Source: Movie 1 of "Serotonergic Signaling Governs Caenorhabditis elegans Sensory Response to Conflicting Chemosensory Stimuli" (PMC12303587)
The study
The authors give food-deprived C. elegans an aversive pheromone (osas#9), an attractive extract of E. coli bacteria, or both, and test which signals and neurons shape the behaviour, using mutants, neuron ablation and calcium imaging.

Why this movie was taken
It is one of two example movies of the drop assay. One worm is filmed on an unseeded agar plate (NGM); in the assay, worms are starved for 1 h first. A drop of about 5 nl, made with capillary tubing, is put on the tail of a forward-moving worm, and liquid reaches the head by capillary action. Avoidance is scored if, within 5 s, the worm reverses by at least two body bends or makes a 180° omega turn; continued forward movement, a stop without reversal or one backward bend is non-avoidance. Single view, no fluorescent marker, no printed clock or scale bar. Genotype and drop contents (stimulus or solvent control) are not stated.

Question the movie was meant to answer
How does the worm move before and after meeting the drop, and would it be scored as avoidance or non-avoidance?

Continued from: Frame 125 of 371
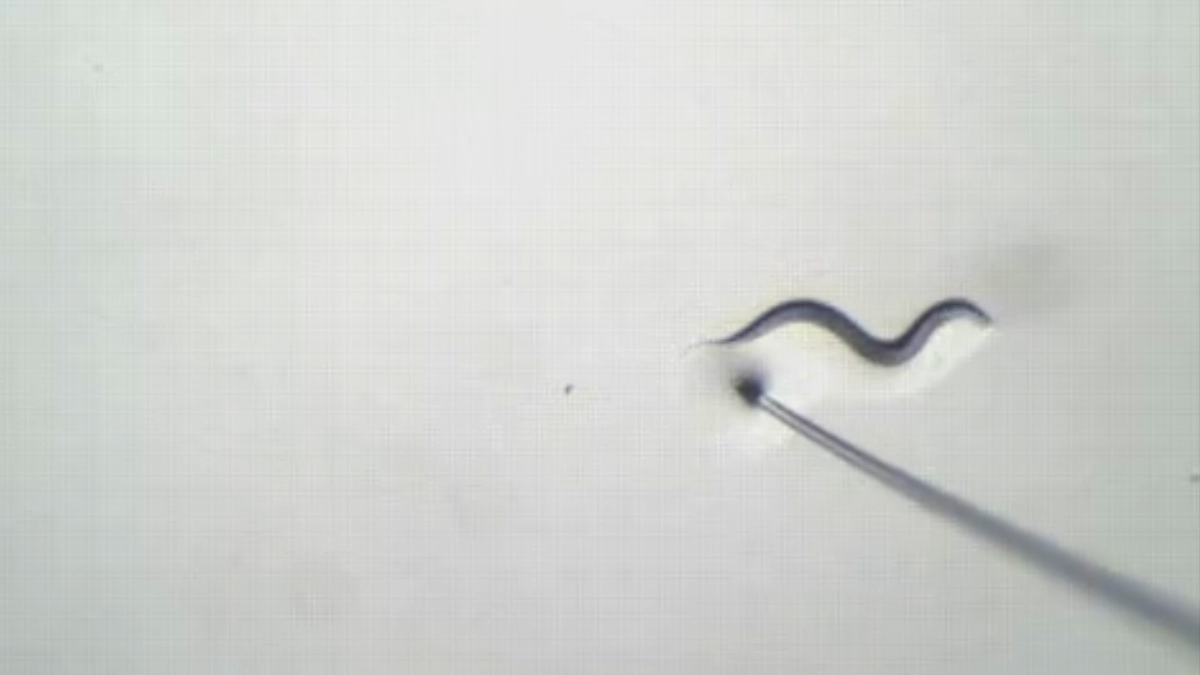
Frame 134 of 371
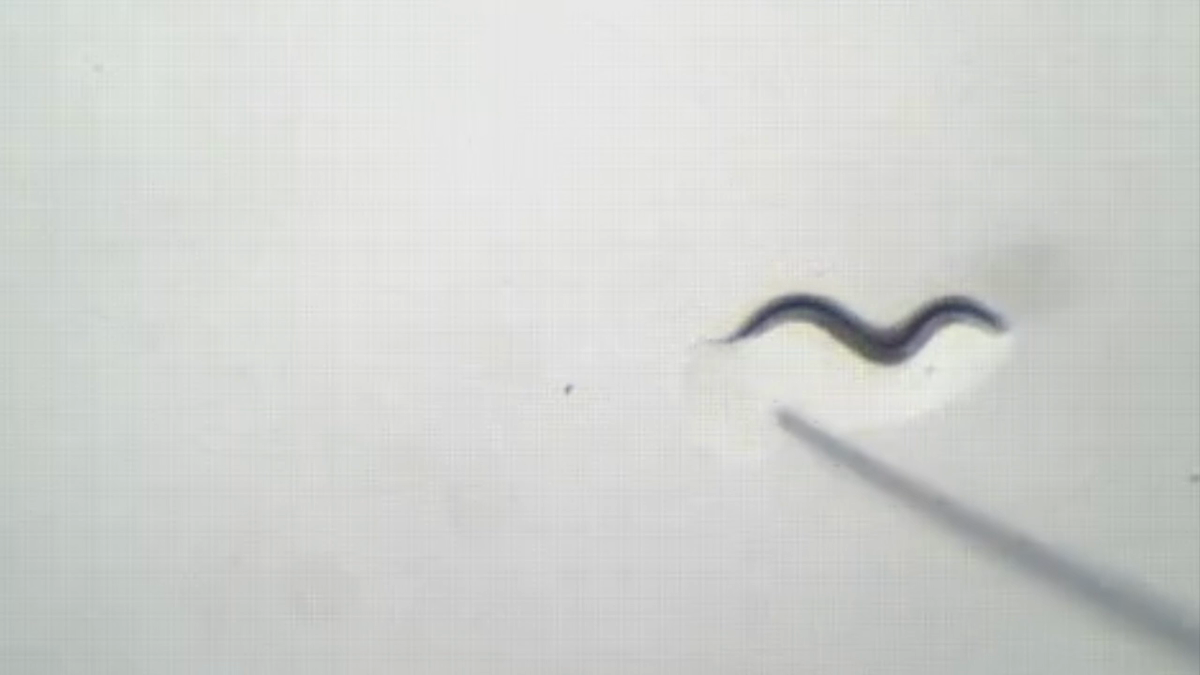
The worm is now in contact with the full drop and is still moving forward. As the capillary empties and withdraws, the liquid widens into a pool along one side of the body, from around the tail to just beyond the head tip. Both the amphid endings and, more clearly than before, the phasmid endings can therefore probably sample it. Wetting of the far side is unclear.

The head tip advances steadily by nearly a full body width and stays gently bent toward the pool, while the trunk crests barely shift on the agar. The motor circuit is thus probably still passing its ordinary forward wave tailward. The body looks darker and thicker at its edges, most likely because the liquid bends light rather than because muscles contract.

No backward slide or omega fold appears, but only about 13 frames have passed since liquid reached the head tip. Sensory signals from neurons such as ASH may not yet have recruited AVA, so forward movement this early does not establish non-avoidance.

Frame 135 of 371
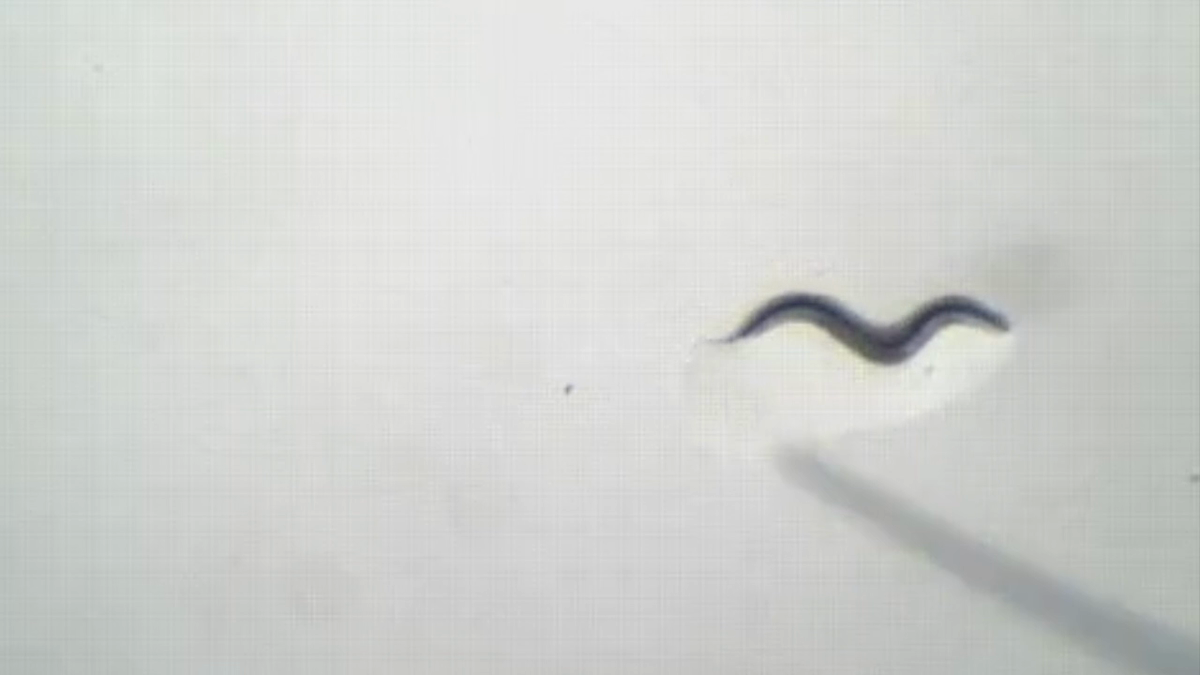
The worm stays in its forward state, with no visible response to the drop yet. Its head tip edges forward by at most a small fraction of a body width and keeps its gentle bend toward the pool, while the trunk bends hold their shape. This is too little movement to separate continued slow crawling from a brief hesitation, and one frame is probably too short for chemosensory input to show as a changed posture.

The capillary lifts and withdraws further, going out of focus, while the pool keeps the same outline from tail to head. The liquid has therefore been left on the agar, so the amphid and phasmid endings probably remain exposed without the capillary nearby. The head lies close to the pool's front edge, so further forward crawling could soon carry it onto drier agar. No backward slide or omega fold has begun, and the outcome is still undecided.

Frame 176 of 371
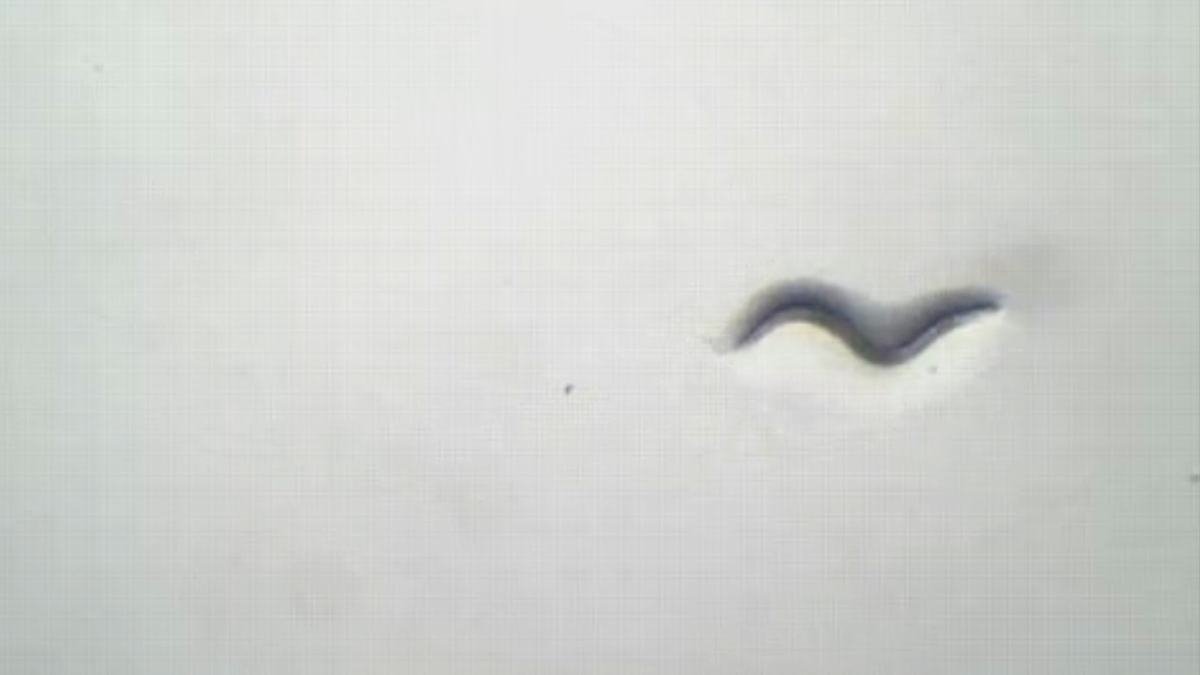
The worm has stopped advancing with the drop still around it, and its head may be just starting to pull back. The head tip edges forward only briefly, then stays almost in place while the head straightens and swings away from the pool. By the end of the interval, the tip has drawn back by about half a body width. The tail and trunk crests hardly move, so the tailward wave that drove baseline crawling has stalled.

Forward drive has probably weakened while head motor neurons still act. Chemosensory input shifting the balance from AVB toward AVA would fit, but so would the mechanical or osmotic effect of liquid, or capillary force pinning the body. The drop's contents are not stated.

The pool narrows, probably as it soaks into the agar, while shading along the far side suggests a meniscus there too. No backward body bend or omega turn has occurred; a stop alone would score as non-avoidance, so the outcome remains open.

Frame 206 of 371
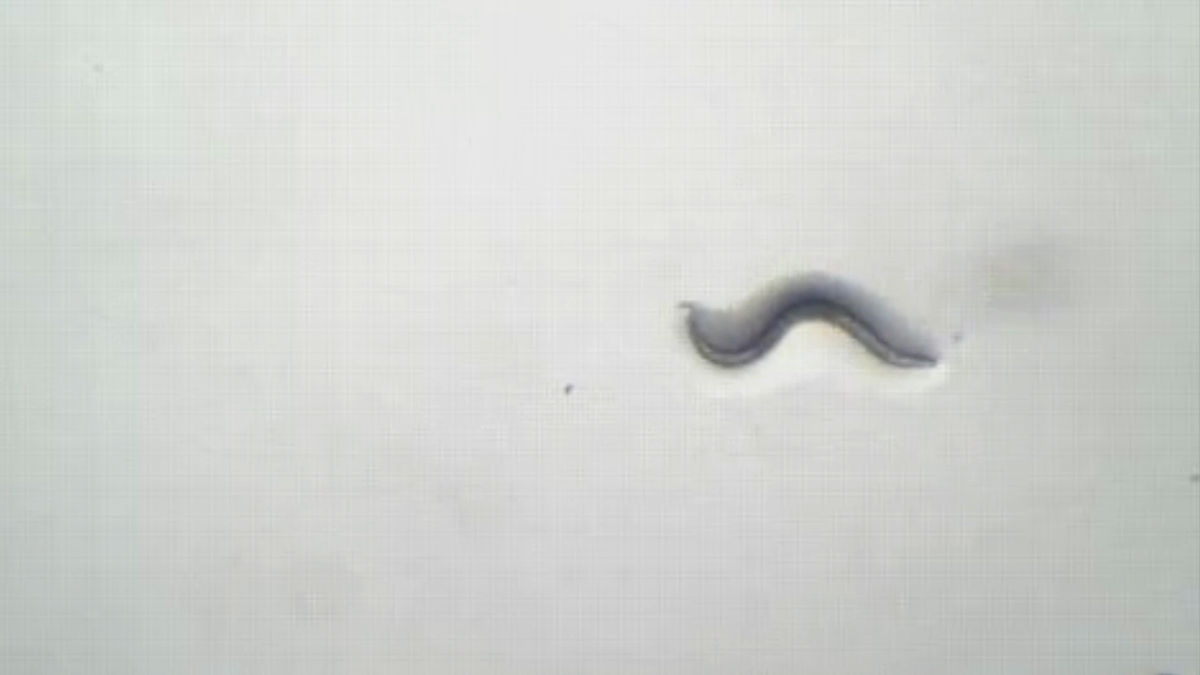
The worm has now switched to a true reversal, so the head withdrawal suspected last time was its beginning. The head slides back along its old path by roughly a quarter of a body length, while the tail pushes backward and curls into a new bend. The mid-trunk crest stays nearly fixed on the agar as the body slides through it, so bends now pass from tail to head relative to the body.

AVA and its partners have probably overtaken AVB and recruited the A-type motor neurons, whose posterior members can start backward bends. The head makes no fresh side-to-side swing. In other work, tyramine from RIM quiets head movement during reversals, which would fit. Sustained propulsion makes simple pinning by the liquid unlikely, but a chemical trigger cannot be told from a mechanical or osmotic one.

About one backward body bend has formed, with no omega turn: this leans toward avoidance but falls short of two bends.

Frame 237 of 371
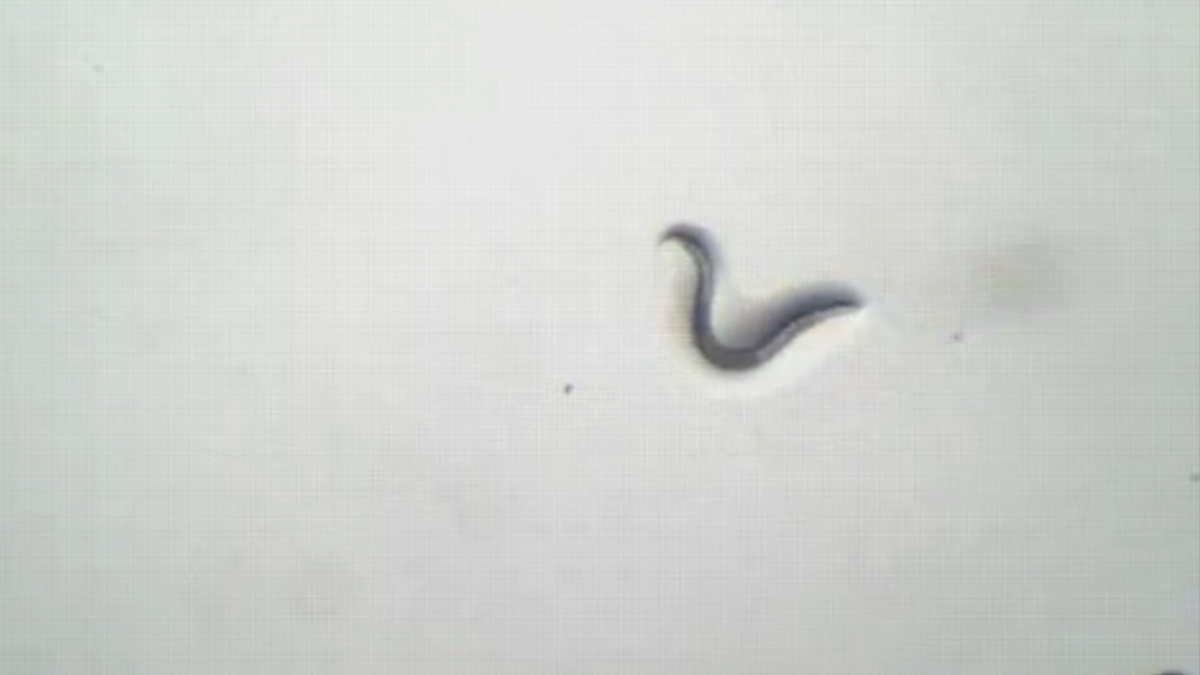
The worm sustains its reversal and is starting the next backward half-wave from the tail. The rear body first extends backward out of the bend begun last time, then the tail tip hooks over to the opposite side. Meanwhile the head retraces its old path by about another quarter of a body length, nearly back to the former mid-trunk crest. The rear bend stays almost fixed on the agar as the body slides through it, so waves still pass headward.

AVA is probably staying active, with A-type motor neurons on opposite sides contracting the tail muscles in turn. The head still makes no clear sideways swing, and the deep V of the trunk is part of this backward wave, not an omega turn.

The head withdraws from the pool's front as the wet margin there shrinks, so retreat may be lowering amphid exposure. A second backward bend is forming, which strengthens the case for avoidance; without a known frame rate, the 5 s limit cannot be checked.

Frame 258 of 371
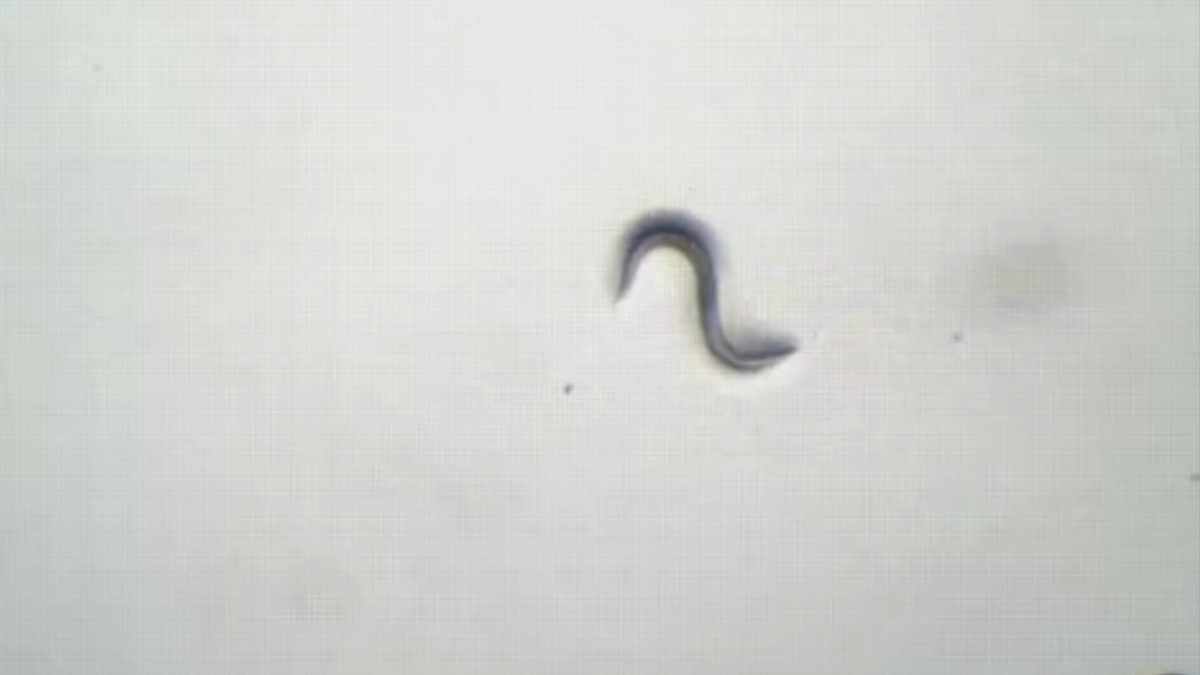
The worm keeps reversing and completes the second backward half-wave. The hook begun at the tail tip grows into a broad, deep arch through the rear body, as the tail pushes backward and then turns down. The head follows by about another quarter of a body length, in fewer frames than last time, so retreat has probably quickened. The former mid-trunk bend stays nearly fixed on the agar but now lies close behind the head, confirming that waves pass headward.

AVA probably remains active, with A-type motor neurons sustaining the alternating contractions. The head makes no independent sweep, and the deep arch is rear-led, so it is not an omega turn.

The bright liquid margin shrinks and moves back with the body, so the worm may be dragging liquid along; lower amphid exposure is less certain than I suggested. About two backward bends now favour scoring avoidance, provided they fall within 5 s (about 4.7 s after liquid first touched the body, near frame 118, if the movie runs at 30 frames per second, which is not stated).

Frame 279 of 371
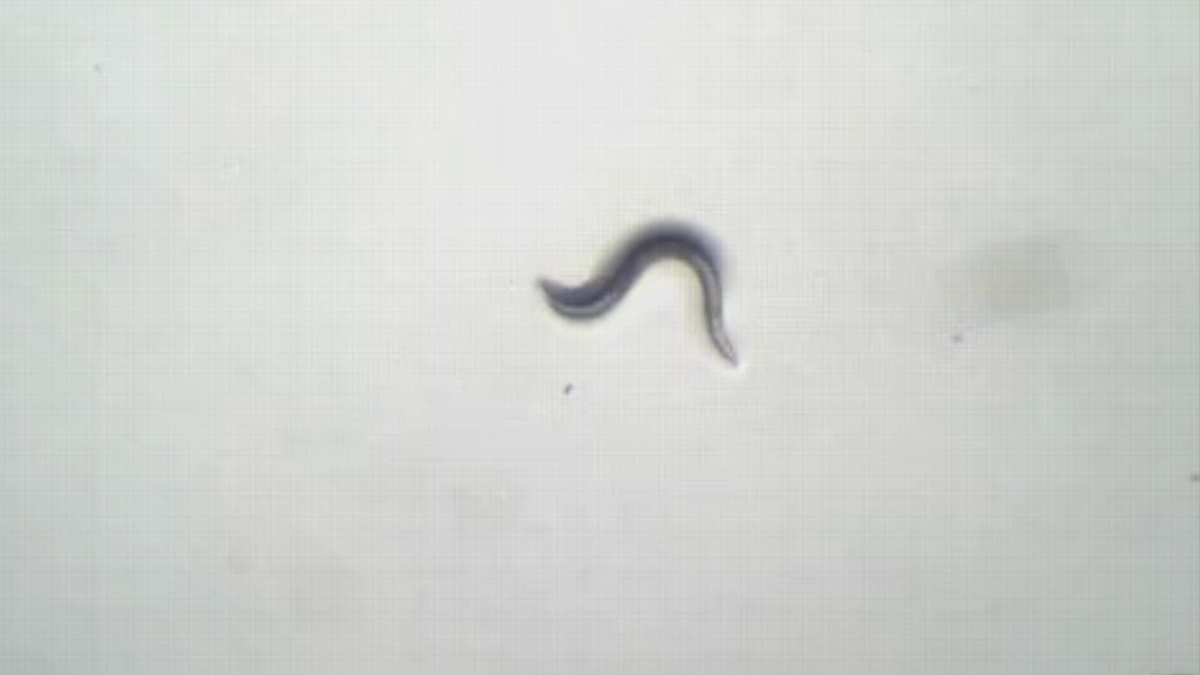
The worm is still reversing, and its rear motor circuit begins a third backward half-wave. The tail extends out of the deep arch, then its tip curls to the opposite side. A-type motor neurons under AVA drive are therefore probably still switching contraction between the two sides of the posterior body.

The head withdraws by about a fifth of a body length through the former bend, and the neck straightens as that bend runs out at the front. The arch stays nearly in place on the agar, so the wave is still passing headward with little slip. The head slides faster early and then slows, which could reflect weakening AVA drive or just the phase of the stroke. It makes no new sweep, and no omega turn has started.

The wet margin contracts to a small rim at the head, so liquid is draining away, though residual exposure is possible. With two backward half-waves complete and a third beginning, avoidance is the likely score if each counts as a body bend and the second fell within 5 s.

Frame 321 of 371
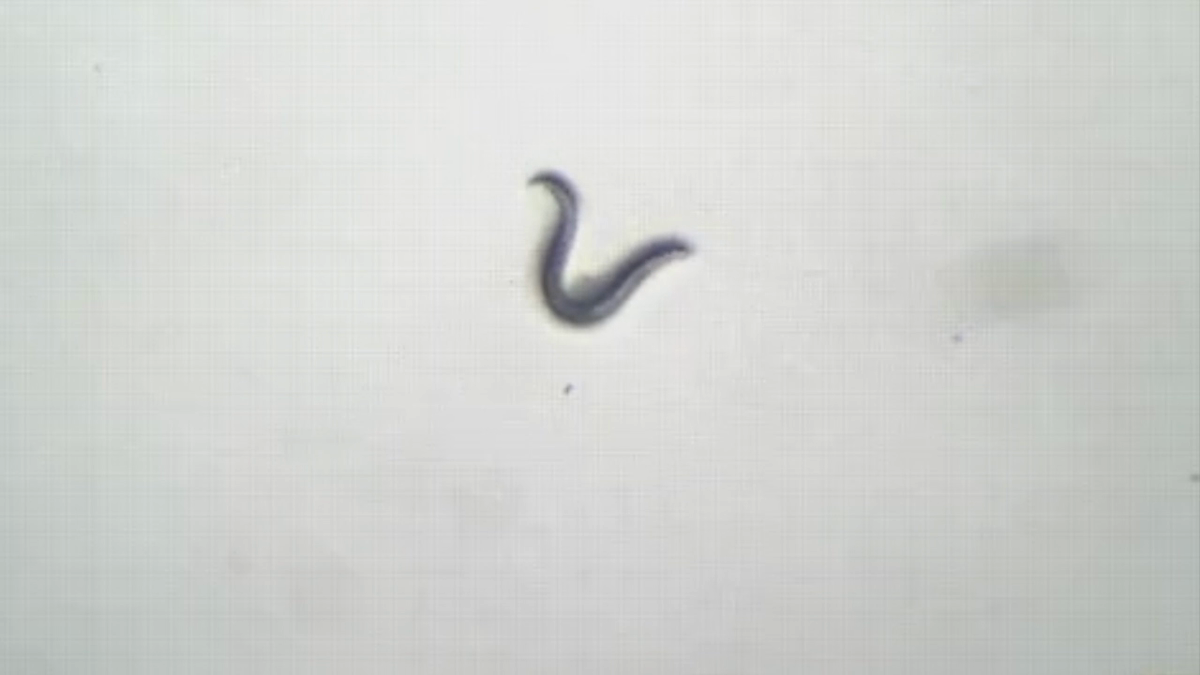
The worm sustains its reversal, completing the third backward half-wave and starting a fourth. The curl at the tail grows into a deep, U-shaped bend in the rear body, and the tail tip then hooks to the opposite side. The head withdraws along the old arch by a little over a third of a body length, and the arch flattens as it runs out at the head. A-type motor neurons, probably still under AVA drive, are thus keeping the headward rhythm going.

Retreat stays slow through the first half of the interval, then runs about one and a half times faster as the new tail hook forms. This weakens my suggestion of waning AVA drive and favours the phase of the stroke, or brief resistance. The head makes no independent swing, and the U is tail-led, so this is not an omega turn.

The wet rim at the head fades, but shading inside the U suggests liquid held there by capillarity, so amphid exposure has probably fallen while rear contact may persist. The extra bends confirm a long reversal; avoidance still depends on the second bend falling within 5 s.

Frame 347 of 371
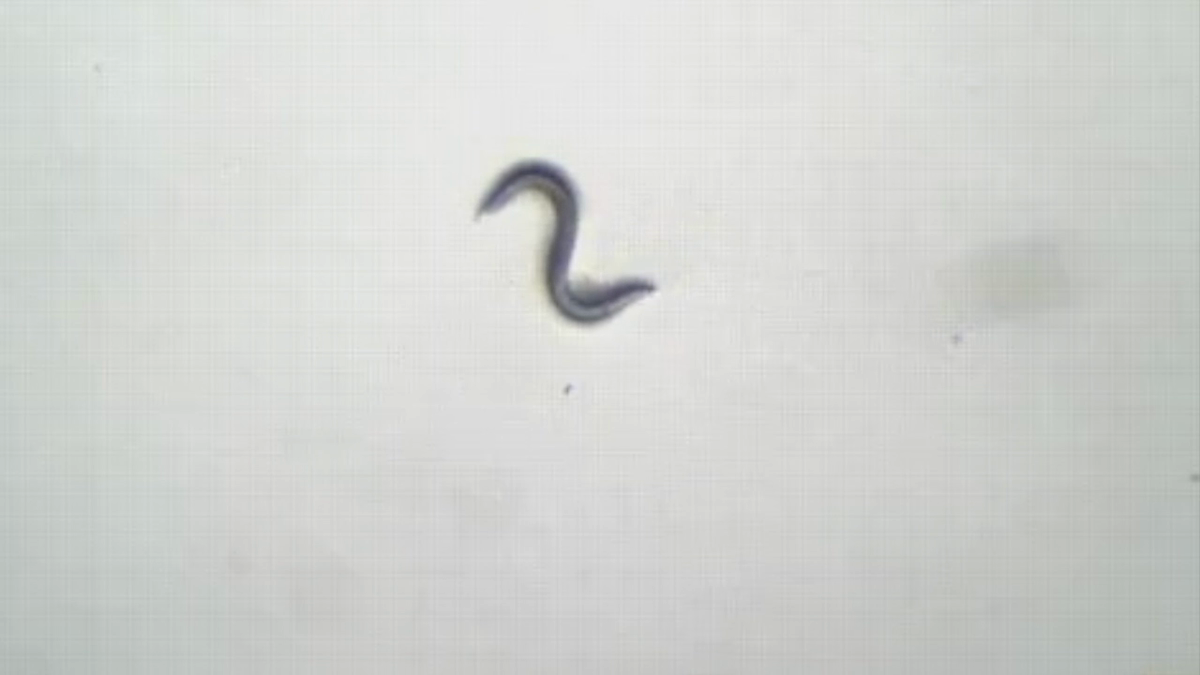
The worm is still reversing, and the tail hook that began last time grows into a broad arch, largely forming the fourth backward half-wave. The tail pushes out and turns down, while the head withdraws by roughly a sixth of a body length. The U-shaped bend stays almost fixed on the agar as the body slides through it, so it now lies closer to the head. The wave is therefore still passing headward, as expected if AVA continues to drive A-type motor neurons. The slight curve at the head flattens as the older bend runs out at the front, without an active sweep or an omega turn.

Retreat slows late in the interval, but earlier slowing recovered, so this need not mean the reversal is ending.

Shading persists inside the U, and the retreating head is being drawn toward it. If this is held liquid, amphid exposure may not keep falling as I suggested. At an assumed 30 frames per second the 5 s window has passed, so the score, probably avoidance, rests on the earlier bends.

